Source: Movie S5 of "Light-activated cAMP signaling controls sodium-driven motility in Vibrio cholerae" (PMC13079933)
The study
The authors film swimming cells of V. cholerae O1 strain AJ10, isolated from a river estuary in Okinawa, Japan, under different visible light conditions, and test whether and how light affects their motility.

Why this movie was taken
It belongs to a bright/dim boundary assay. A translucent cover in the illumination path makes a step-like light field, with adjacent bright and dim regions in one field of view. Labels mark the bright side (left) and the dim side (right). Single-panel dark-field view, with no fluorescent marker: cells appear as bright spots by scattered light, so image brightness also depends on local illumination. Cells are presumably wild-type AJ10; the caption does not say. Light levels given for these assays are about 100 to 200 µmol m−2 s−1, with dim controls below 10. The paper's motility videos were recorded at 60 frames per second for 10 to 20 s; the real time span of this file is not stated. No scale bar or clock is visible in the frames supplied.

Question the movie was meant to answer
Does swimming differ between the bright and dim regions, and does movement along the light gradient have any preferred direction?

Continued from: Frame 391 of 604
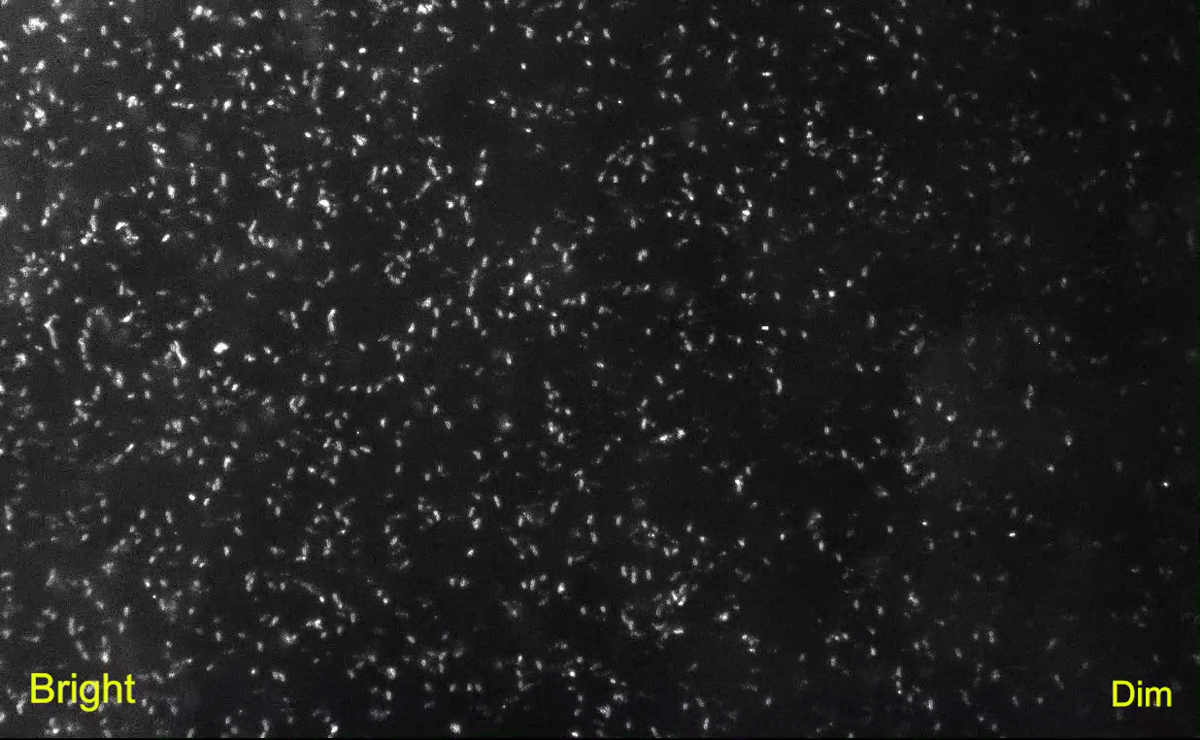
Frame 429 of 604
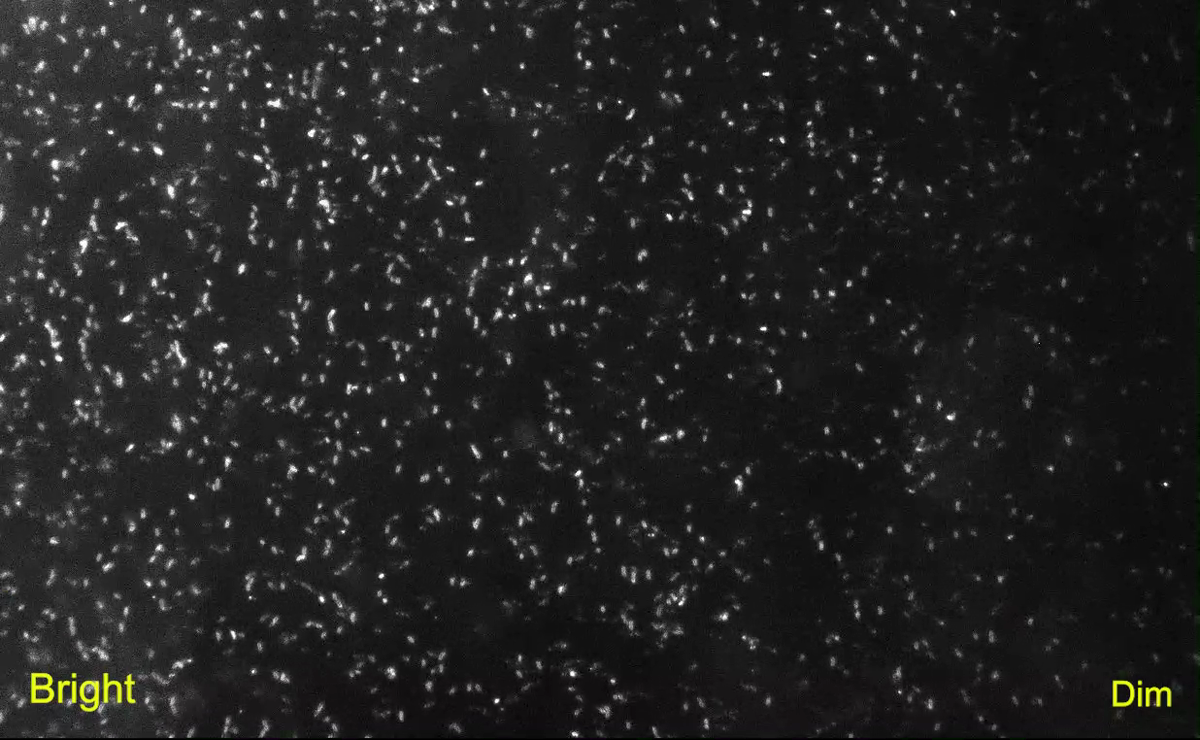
Surface-held cells keep anchoring the scene while swimmers touch and leave them. The compact cell beside the forked group swells midway through the interval as swimmers come up to it, one of them visibly touching its side, then shrinks to a plain rod-like spot and ends as an irregular, lobed outline without leaving its place. Visiting cells account for the largest swelling; the later change of shape could still be the held cell rocking, or a second cell beside it.

Other contacts also pass quickly. One long body on the bright side gains a bright end as a rod overlaps it. The row of rods along the gradient keeps its core in place while rods join it at one end, so the row as a whole is not travelling.

About 125 cells swim at any moment in the brighter half and about 18 in the dimmer half, where most visible cells hold still and a few swim in arcs or turn. Swimmers go both ways along the gradient: 60 of 118 paths end nearer the dim side.

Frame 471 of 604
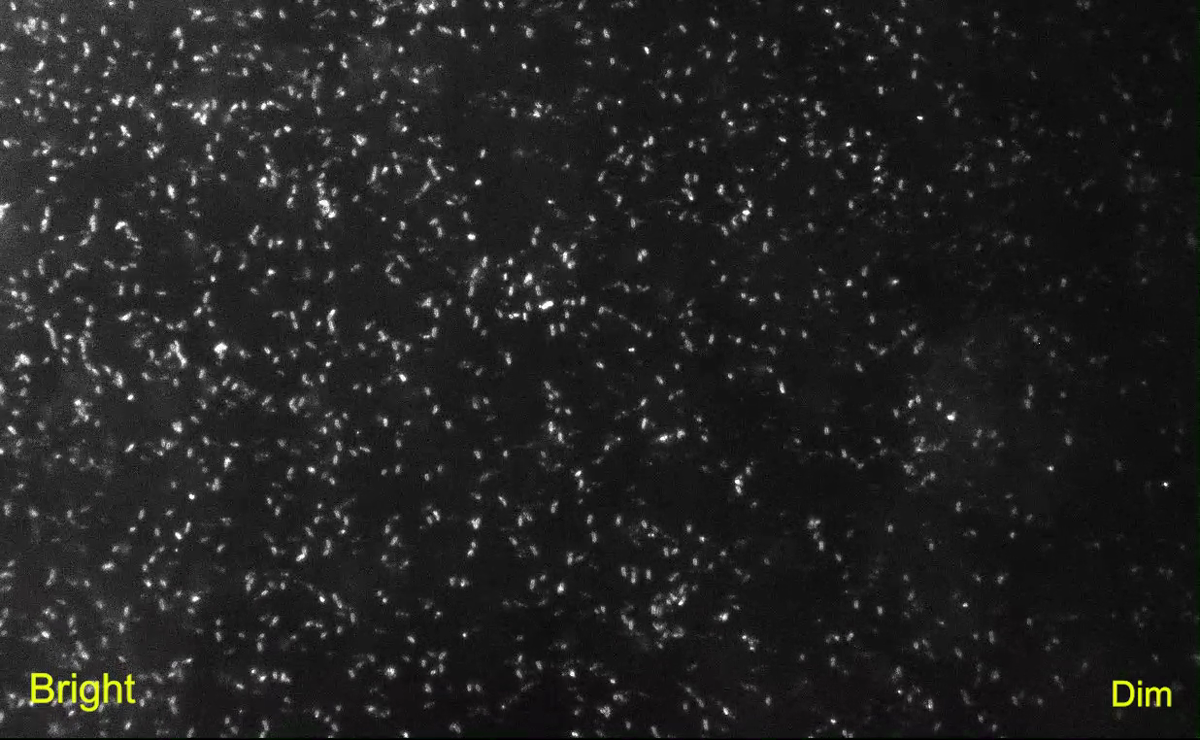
One swimmer now lands and stays. Near the middle of the field, a bright elongated cell comes to rest about two thirds of the way through the interval beside a tiny bright speck, and remains there while its free end tilts. It has probably caught the surface near one end: in other work, MSHA pili act as an anchor about which a swimming *V. cholerae* cell turns before it attaches fully (PMC8282333). Neighbouring swimmers pass within a body length without stopping.

The compact cell beside the forked group is visited again. It is small early on with a swimmer next to it, becomes large when rods lie against it, and stays broad as another moves off. These visits are visible, so the swelling does not by itself show that the held cell is rocking. A long body that had gained a bright end is slim again, and swimmers thicken the held row along the gradient into a clump.

About 130 cells swim in the brighter half and about 18 in the dimmer half; 70 of 138 paths end nearer the dim side. Held cells arrive and leave in near balance on both sides.

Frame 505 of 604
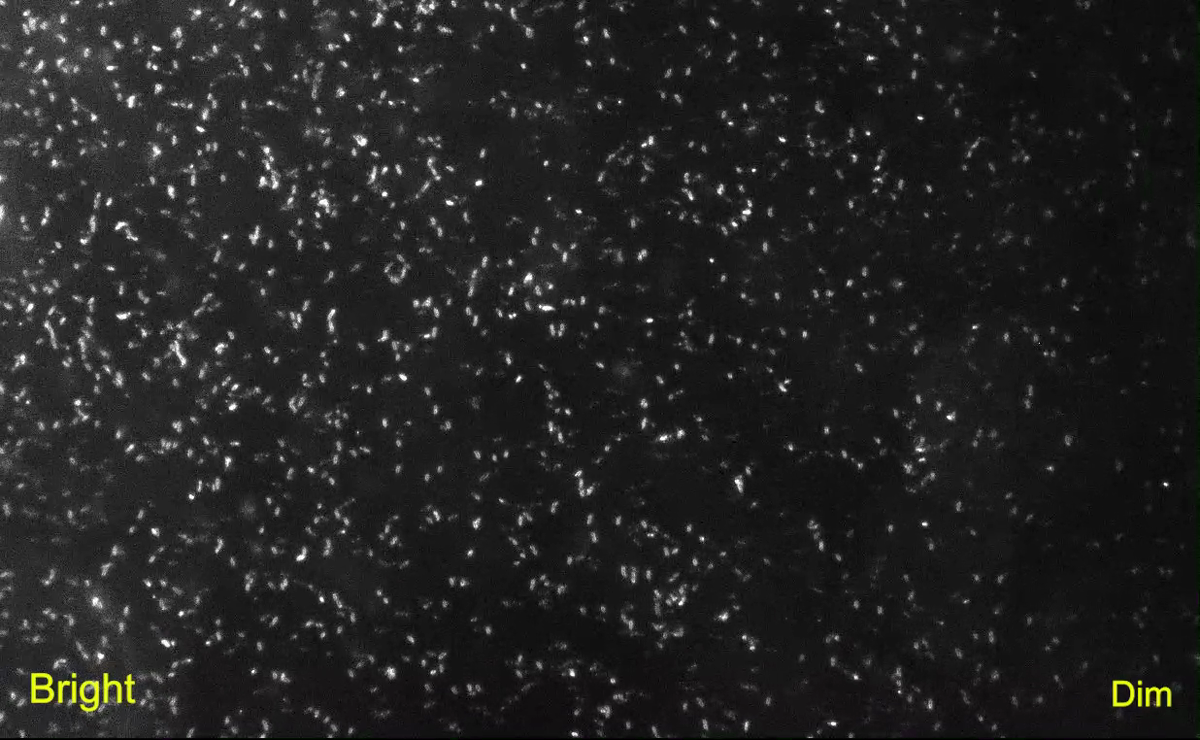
Swimmers keep exchanging around the held population, but the new arrival near the middle of the field stays. It keeps its position beside the tiny speck throughout while its outline swings from one side to the other and shortens and lengthens, as a cell anchored near one end would. Landing is therefore still occurring during the film, in a zone between full bright and full dim.

On the bright side, the clump on the row of rods along the gradient disperses as the visiting swimmers leave, and the row's original core remains where it was. The compact cell beside the forked group stays broad and bright at first and ends as a dimmer, lobed outline in the same place. The lobes suggest that it is more than one body, either a held cell with a lasting neighbour or one that is bent or tilted. The forked group and long bodies stay firmly attached.

Swimming remains much commoner in the brighter half, about 128 cells at a time against about 21 in the dimmer half. Paths still show no preference along the gradient, with 62 of 115 ending nearer the dim side.

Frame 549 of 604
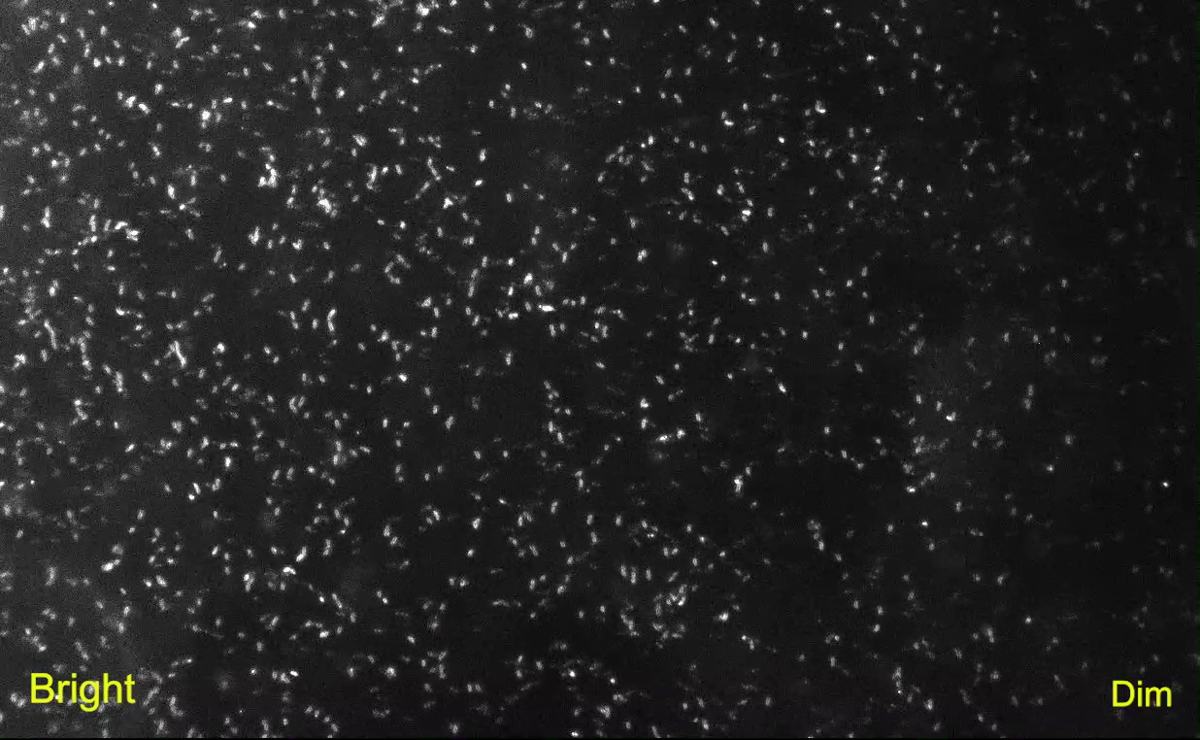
Surface-held cells keep their grip while swimmers make brief contacts, and several outlines reverse again. The compact cell beside the forked group begins broad and lobed, changes through block, crescent and arch shapes within fractions of a second, and ends small and compact in the same place. Only one passing swimmer comes close early on and it moves off, so these later changes fit two bodies, one of which moves against a fixed one, or a single bent cell swivelling on an anchor. This is the clearest stretch in favour of movement at the attachment site.

The forked group briefly gains a string of rods at one end, and a long body nearby gains a bright clump, looks longer, then slims again. Swimmers lying against them explain this; growth does not. The cell that landed near the middle of the field stays in place with a slowly changing tilt, while swimmers touch it and go.

About 120 cells swim in the brighter half and about 19 in the dimmer half. Of 134 paths, 74 end nearer the dim side, close to an even split, so no directional preference is evident.

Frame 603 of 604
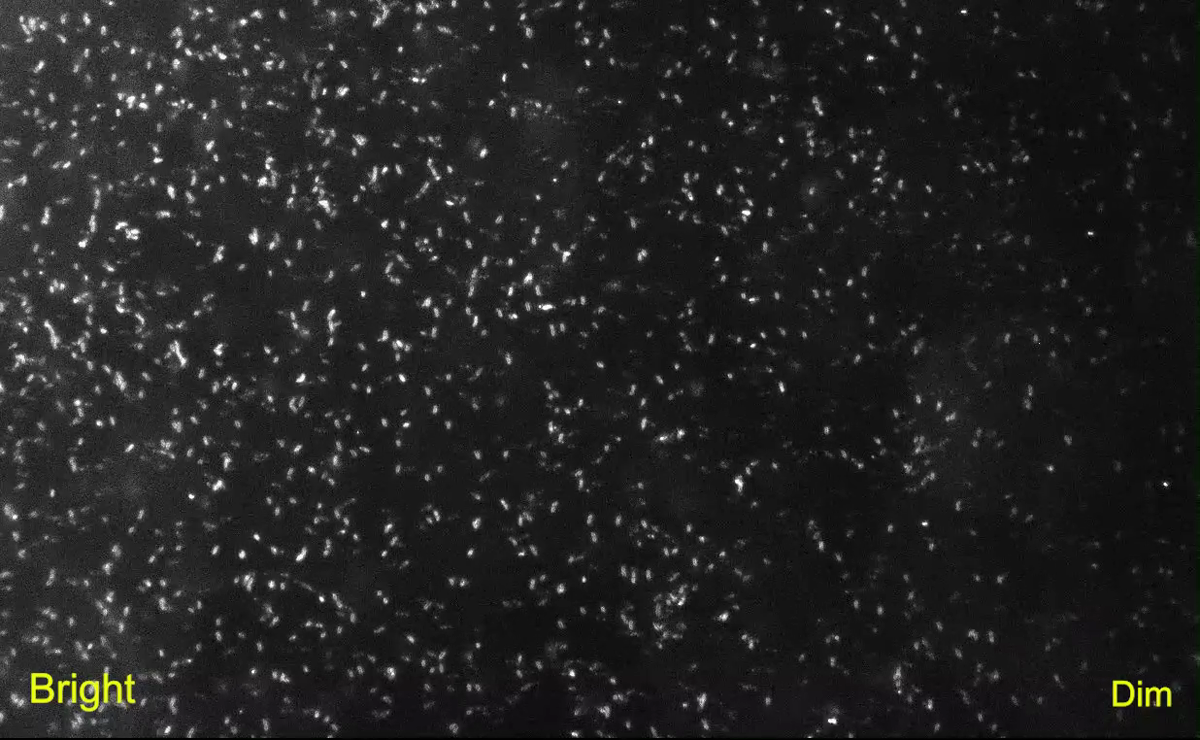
Surface-held cells and swimmers remain mixed to the end. Beside the arched group on the bright side, a line across the gradient is made of separate held rods that do not move. Its apparent bending, shortening and straightening come from swimmers filling the gaps and from a bright cell at its foot that changes outline close to one place, so it is not a flexible chain or one long cell. The compact cell beside the forked group enlarges when a swimmer visibly joins it from below and shrinks again afterward. The cell that landed near the middle of the field is still attached, more than two seconds after it arrived if the file runs at 60 frames per second. The forked group and long bodies hold firm.

The difference in swimming persists over the full ten seconds: about 114 swimmers at a time in the brighter half and about 14 in the dimmer half, against held populations that differ far less. Yet 108 of 198 paths in this last stretch end nearer the dim side and 90 nearer the bright side. Motility therefore varies along the light field without any visible steering along it.

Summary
These *V. cholerae* form two mixed populations: cells held in place, probably at the glass, and cells swimming through a thin focal layer. In other work, a sodium-driven polar flagellum powers swimming (PMC11940527) and MSHA pili help hold cells at surfaces (PMC8282333). Times assume 60 frames per second; the file shows no clock.

From the first second, swimmers trace smooth, often curved runs, and this continues to the end. About 105 to 140 swim at any moment in the brighter half of the field and only about 14 to 21 in the dimmer half. Held cells are far more evenly spread, roughly 530 and 415, and nearly all keep their places from start to end. Swimmers touch, slide along and leave held cells, thickening them only briefly (frames 171–201, 317–331). Held cells arrive and leave in near balance. One swimmer lands near the middle of the field (about frame 457) and stays to frame 603.

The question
Swimming does differ. In the brightest quarter there are about 83 swimmers at a time, and in the dimmest about 4 or 5, a roughly twelvefold lower ratio of swimmers to held cells. Weak scattering does not explain it: held cells are still resolved in the dim region, and bright-side swimmers dimmed and made noisy to match would still be found. The change is mainly in how many cells swim. Their speed hardly differs, about 15 body lengths per second in bright light and 14 in dim. Swimmers thin gradually, already within the bright half, rather than at a sharp step.

No preferred direction along the gradient appears. Of 2,020 paths, 1,033 end nearer the dim side. Around the middle of the field, 15 to 20 paths cross each way in nearly equal numbers. A slight drift out of the brightest part is no more than expected from cells wandering away from where swimmers are dense, and a weak bias could be missed. This looks like light-linked motility (kinesis) without steering (taxis), but one field with no uniform-light control cannot exclude a local difference in depth or history.

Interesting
1. Light here goes with more swimmers rather than faster ones, yet in the same study's film of a whole field (Movie S1) many cells swim with the light off, and they swim about 1.4 to 1.5 times faster after it comes on. The two films may differ in exposure time or in how close to the glass they were taken. I am confident of both patterns, not of why they differ. Reversing which side is bright, with the same cells, would test whether the swimmers follow the light.

2. Many paths curl, and 27 of 34 followed full loops turn in the same sense. Swimming close to the glass would do this; in other work, tight orbiting reflects MSHA pili gripping the surface and precedes attachment (PMC4624765). I am fairly sure of the curling, less of the cause. Comparing MSHA-deficient cells, and focusing deeper, would separate pili from the effect of the wall alone.

3. Contact seldom leads to capture, but the cell that lands near frame 457 stays and tilts about one end. The compact cell beside the forked group changes shape in place too; visiting swimmers are seen to cause some of this (frames 307–327, 557–569), while the changes at frames 513–549 may be true swivelling. Labelled pili and flagella would show which cells are anchored and still driving their motors.

